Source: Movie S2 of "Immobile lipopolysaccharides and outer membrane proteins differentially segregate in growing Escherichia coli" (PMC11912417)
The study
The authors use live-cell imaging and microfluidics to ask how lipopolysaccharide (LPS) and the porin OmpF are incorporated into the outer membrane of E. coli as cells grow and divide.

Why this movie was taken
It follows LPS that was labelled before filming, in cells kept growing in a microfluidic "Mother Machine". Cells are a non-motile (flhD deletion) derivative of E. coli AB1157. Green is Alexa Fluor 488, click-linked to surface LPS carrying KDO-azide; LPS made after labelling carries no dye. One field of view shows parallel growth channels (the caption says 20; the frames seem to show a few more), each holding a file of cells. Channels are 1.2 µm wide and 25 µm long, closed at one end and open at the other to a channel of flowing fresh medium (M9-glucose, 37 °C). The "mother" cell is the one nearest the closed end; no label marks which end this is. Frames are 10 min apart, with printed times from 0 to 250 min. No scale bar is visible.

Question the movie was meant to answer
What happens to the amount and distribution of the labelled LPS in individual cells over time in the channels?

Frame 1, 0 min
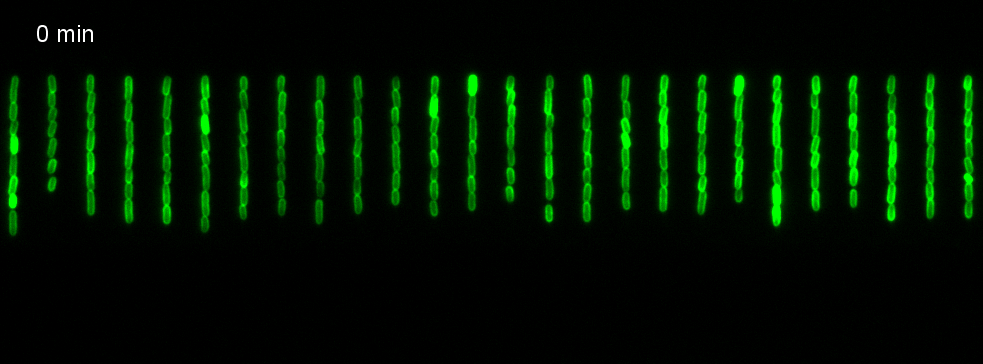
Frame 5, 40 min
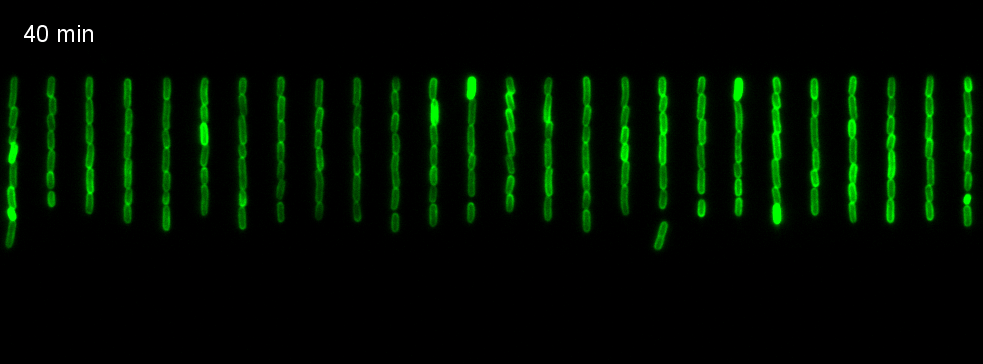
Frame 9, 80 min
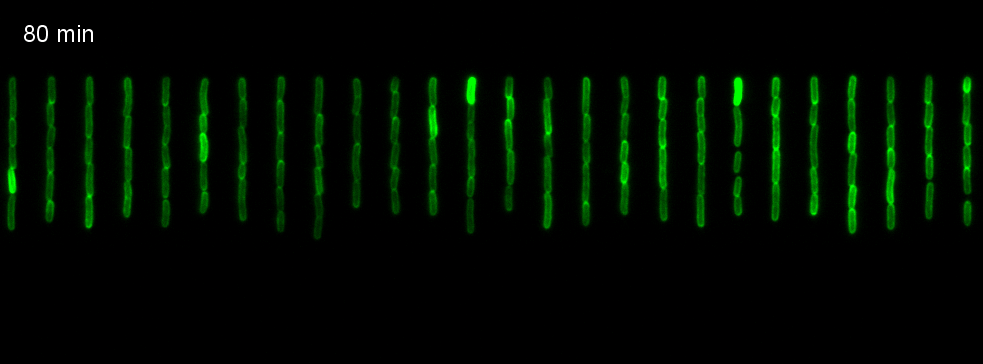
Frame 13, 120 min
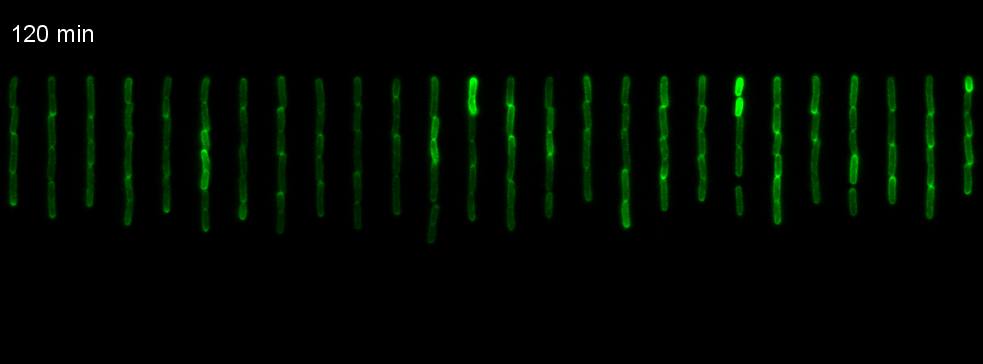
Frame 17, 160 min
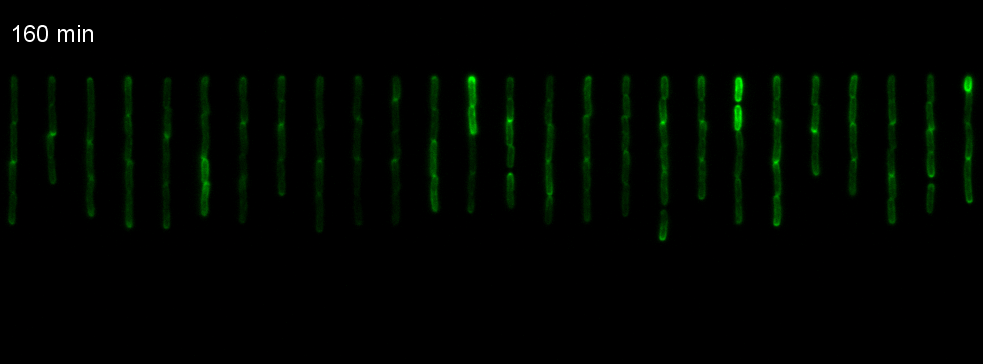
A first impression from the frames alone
Old poles are slow but not inert: they seem to lose much more label than a non-growing cell. From the notes: pole-to-wall ratio rises from about 1 to about 2.7 while label per length falls to about a tenth. Taken together, these imply that the pole itself keeps only roughly a quarter to a third of its starting signal. The non-growing mother lost under a fifth from 70 to 250 min, so bleaching cannot easily explain the polar loss. Inference: some new LPS enters the cap, old LPS leaks slowly into the growing wall, or blur mixes the shrinking wall signal into the polar measurement. An intermediate behaviour could help reconcile reports that differ on polar retention.

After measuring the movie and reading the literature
Old bacterial poles lose old LPS, only slowly
In all 14 measurable growing E. coli mother cells of one movie, the old cell tip gave up about two thirds of its labelled surface LPS in four hours, more slowly than the nearby side wall but far faster than the one neighbouring cell that was not growing.

A cell at the closed end of a mother-machine channel keeps the same pole against the wall for the whole film. If that pole took in no new lipopolysaccharide (LPS) and lost none, its label should fade no faster than in a cell that has stopped growing. First, the limits: only one clean arrested cell exists in this field, no other movie carries the label, and the movie is display-scaled, so mechanism cannot be tested.

The pixels show clear polar loss. I estimated the background hidden below black in each frame and used 14 mothers with little or no saturation. By 250 min the cap holds a median 0.31 of its early label and the nearby wall 0.19. From 70 to about 240 min the cap keeps 0.35-0.51 in 14 of 14 files, against 0.93 in the single arrested mother. This survives other offsets. The reader's pole-to-wall rise to 2.7 does not: corrected, the ratio goes from 0.80 to 1.33.

Blur is the obvious rival, because a dimming wall drags down a smeared pole. Tested file by file with a very broad blur, an inert hemisphere is too bright in 14 of 14. A tiny inert tip of about 0.1 um is not excluded: only 1 to 7 of 14 files fall below it. So the hemisphere as a whole is not sealed, but its apex might be. Nor is label simply shed: in the two bright lineages the total stays roughly level while the caps dim by half. Whether new LPS enters the cap, or old LPS is pushed or drifts into the wall, is untested.

Some measurements blur the picture. Cap and wall separate clearly between 90 and 170 min (14/14), but only weakly before 90 min (11/14) and after 170 min (10/14). One of 14 files ends with no polar excess (0.92), and one of the two bright lineages shows almost none. Pole age at labelling may matter; it is unknown.

The source paper already reports slower decay in mothers, 'moderate accumulation' at their poles, and non-growing controls, and its model draws LPS insertion at poles too. It gives whole-cell means and normalised or rescaled profiles, not the pole's own decay; 'accumulation' is relative. Published work disagrees: one study finds no new LPS at old poles, another no polar enrichment of old LPS. This intermediate rate lies between them. It sharpens a reported result and is not a new phenomenon.

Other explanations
1. Inert apex of 0.1-0.2 um with a renewing cap edge (about 40%, overlaps the best explanation). For: 1 px predicts about 0.27-0.30 at 250 min, observed 0.31, and 0.70 vs 0.68 at 90 min. Against: free cap fits better; 2 px too bright in 9-14/14 files.
2. Whole hemisphere inert, loss only optical mixing (under 5%). Against: 14/14 files, fits. For: none found.
3. Bleaching or label release as main cause (under 5%). Against: arrested cell loses 7-13% (n=1); 2/2 bright lineages keep their total; paper's 35 non-dividing cells keep about 82% at 180 min (Fig. 4B). For: PMC13590524 reports LPS export by vesicles in batch culture.
4. Display clipping and saturation: real, inflated the reader's ratio and wall loss; polar loss survives correction.
5. Poles of different age at labelling as a modifier (about 40%, untested). Cap/wall spans 0.92-1.64; lineage 739 shows almost no excess (1019 vs 902), 472 about 2.5-fold.

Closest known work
Nearest: PMC11912417 (source, opened): same movie, same qualitative result (mild polar retention, non-growing control, LPS insertion drawn at poles). Left as new: only the pole-resolved absolute decay, its rate against wall and arrested cell, and the test excluding an inert hemisphere.
PMC11898776 (opened): inducible waaL plus fluorescent WGA; new modified LPS never detected at old poles over several generations. Same question, opposite expectation for a whole cap; different probe, strain and chase direction.
PMC13590524 (opened): Kdo-azide pulse-chase with dSTORM; no progressive polar enrichment of old LPS; notes that insertion at poles could cause this; vesicle loss. Batch culture, no fixed pole followed.
PMC3459847 (opened): LamB label-and-chase, model with inert poles; protein, not LPS.
PMC9242858 (abstract only): mature peptidoglycan suppresses OMP insertion.
PMC1064060, PMC387780: not available, so older work was not checked.

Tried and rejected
Reader's ratio of 2.7 not reproduced; wall fall to a tenth largely display clipping. Excess-area inert length per file: too noisy before about 120 min; late values about 2 px, larger than the 1 px from the profile fit, so a small inert tip is not ruled out. Early protection absent: unclear, since cap exceeds wall at 90 min in 14/14, 10/14 or 12/14 files depending on the wall band. Extra arrested controls: none clean. Automatic file-end poles: failed in 5 of 12 files, so opposite poles not used. Two-level split of lineage 472 failed after frame 20; hand-set boundaries replaced by an automatic search giving the same result. Frame 22 offset interpolated (stray bright material).

